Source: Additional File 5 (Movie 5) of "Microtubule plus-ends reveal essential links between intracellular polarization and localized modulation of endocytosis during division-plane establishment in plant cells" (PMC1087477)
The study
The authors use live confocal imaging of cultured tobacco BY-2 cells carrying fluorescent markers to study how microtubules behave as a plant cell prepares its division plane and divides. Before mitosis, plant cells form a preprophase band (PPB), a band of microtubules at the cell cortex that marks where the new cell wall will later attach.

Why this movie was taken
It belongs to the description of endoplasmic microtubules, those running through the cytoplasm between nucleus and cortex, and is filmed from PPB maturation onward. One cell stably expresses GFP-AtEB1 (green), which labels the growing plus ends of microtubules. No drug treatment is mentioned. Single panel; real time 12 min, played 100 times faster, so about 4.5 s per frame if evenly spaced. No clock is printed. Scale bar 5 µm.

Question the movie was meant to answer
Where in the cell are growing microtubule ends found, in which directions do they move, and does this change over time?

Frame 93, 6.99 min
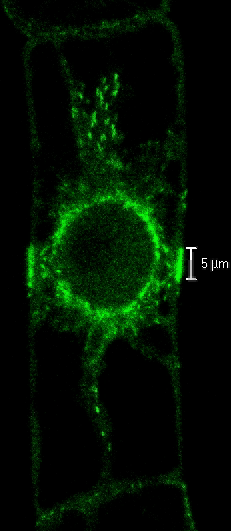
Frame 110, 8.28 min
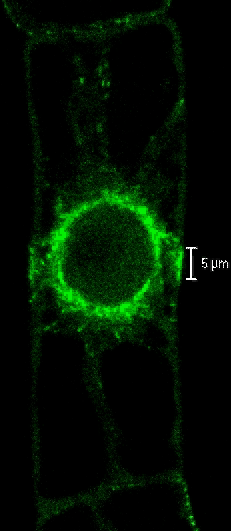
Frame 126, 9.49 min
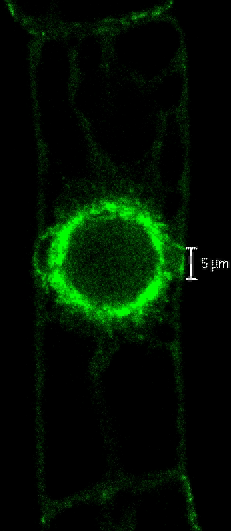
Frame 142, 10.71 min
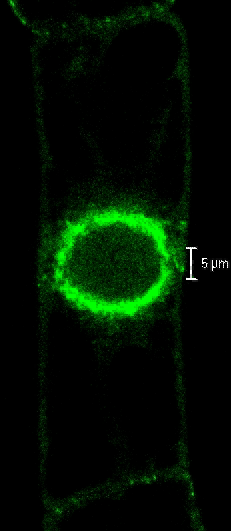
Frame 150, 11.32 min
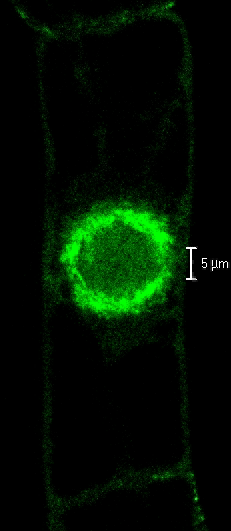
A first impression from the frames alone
The nucleus flattens into a lemon shape pointing at the division site, then rounds up and slightly elongates the other way. Seen: the nucleus shortens along the cell axis at nearly constant width. By about 10.6-10.9 min its flanks are drawn into blunt points facing the former band, where the rim is thin or open and short bridges remain. As the bridges vanish by 11.3 min, the figure narrows across the cell, and by 12.0 min it is slightly longer along the axis than across. Inference: bridges to the division site may hold or pull the flanks under tension and then release them. This would fit the band site positioning the nucleus mechanically even after most growing ends have left it. Pressure from cap microtubules or a changing section could contribute; a plane shift alone would not easily reverse the aspect ratio.

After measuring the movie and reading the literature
Plant nucleus flattens, then narrows as envelope leaks
In one of one suitable untreated tobacco cell the nucleus lost about a third of its length along the cell with little change in width, then narrowed at about the time its envelope began to leak; what causes either step was not tested.

No test here can show force or cause: that needs bridge cutting, drugs, an envelope marker and 3D volumes. What follows is one cell in one plane, plus one unmatched comparison.

Before a plant cell divides, growing microtubules link the nucleus to the cortical band marking the division site. The first reader saw the nucleus flatten, point at the band and round up, and proposed that the bridges pull on it.

The flattening is real in 1 of 1 suitable untreated cell. The inner rim goes from 15.2 x 17.9 to 14.2 x 12.1 µm (width x length), starting near frame 64. The outer edge also becomes wider than long, ratio 1.13 at frame 143, so inward rim thickening is not the whole effect.

The lemon points are not confirmed. Inner flanks deviate from an ellipse by 0.1 µm or less, although smoothing could hide small points and one 0.28 µm deviation lies near the left flank. Only the outer glow looks drawn out in some frames. The flank rim is thin, 0.74 of cap brightness at frame 144.

The reversal is real for the outer figure, which ends at ratio 0.92, but it is then a forming spindle. GFP begins to fill the nucleoplasm at frame 141 (140-142) and width falls from 143 (142-144). The left bridge breaks at 147 (142-148), but the right at 135 (130-141). Narrowing near envelope leakage is therefore seen; 'before bridge loss' holds for one bridge of two.

Other measurements favour tension. Ridge and outer width grow by about 0.6-0.7 µm before breakdown. Inner width does not grow.

Movie 11 is the only other movie viewed with a nucleus entering breakdown. It did not flatten (0 of 1). It narrowed from 98 to 86 px around nucleoplasmic filling (1 of 1), but narrowing began one or two frames before the measurable rise. Its rim points lay away from the band bridges. NPA, two bands and another marker make it a weak control.

The source paper pictures the change in Figure 2J-L. The passages read discuss pushing/pulling and centring by bridges, not shape. Searches found no open paper with this sequence, with poor cover of older plant cytology.

Verdict: a sound shape observation, overstated points, and an untested mechanism. Envelope leakage is slightly preferred (0.5) over bridge release (0.25) as the trigger of narrowing.

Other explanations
(a) Bridge tension holds the flanks and release rounds the nucleus (first reader), about 0.25 as the cause of the narrowing. For: width held while length falls; thin flank rim; right bridge fades first; the ridge widens from 15.8 to 16.4 µm (frames 114-139) and the outer width from 18.4 to 19.1 µm (frames 117-143) before breakdown; Movie 11 widens 90 to 98 px before breakdown, though a flank bump may inflate this. Against: inner width never exceeds its start; no clear inner point; left bridge persists as narrowing starts; in Movie 11 rim points lie away from the band bridges.

(b) Remaining 0.25 for the narrowing: other or unresolved, including both acting together, contraction of the rim, or cell-width change.

For the earlier flattening, separate from the above: polar microtubules pushing or accumulating (rim brightens as length falls; no force measured); general prophase volume loss with anchored flanks (volume not measurable in one plane); optical or threshold effects, about 0.1 for most of it, since inner and outer contours agree in direction and Figure 2K shows it by eye.

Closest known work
Nearest opened: PMC1087477, the source. Same: this cell, shape change pictured, nuclear positioning by pushing/pulling and band-bridging microtubules proposed. Left as new: the measured shape course and its order against nucleoplasmic filling, in one cell. PMC6527396 (passages opened): plant band, polar caps, envelope breakdown; no shape sequence in the passages. PMC4410512 (passages opened): division microtubules; no shape sequence in the passages. PMC10338514 (abstract only): nuclear shape instabilities before breakdown; a related idea, with inward fluctuations rather than flattening at a plant band. PMC1993828 (abstract only): nuclear shape under microtubule force in fission yeast, closed mitosis. PMC1143073, recalled as an Arabidopsis EB1 study, was unavailable. Older plant cytology outside the open collection may describe this.

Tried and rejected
First tracer leaked into the cortical band on the right; second locked onto wrong edges inside the nucleus before about frame 105, so only its later values are quoted; a check printed nothing. Inner values come from the closed-path tracer checked by overlay and trusted to about frame 147; later values use the outer contour, whose length is clipped at about 19.2 µm before about frame 123. The fourfold Fourier term for points had no consistent sign. Movie 11 contours include a notch at an inner loop and a flank bump. No tool calls remained for the final check, so the unviewed Movies 4 and 9 and Figures 1, 3 and 5 stay unviewed.

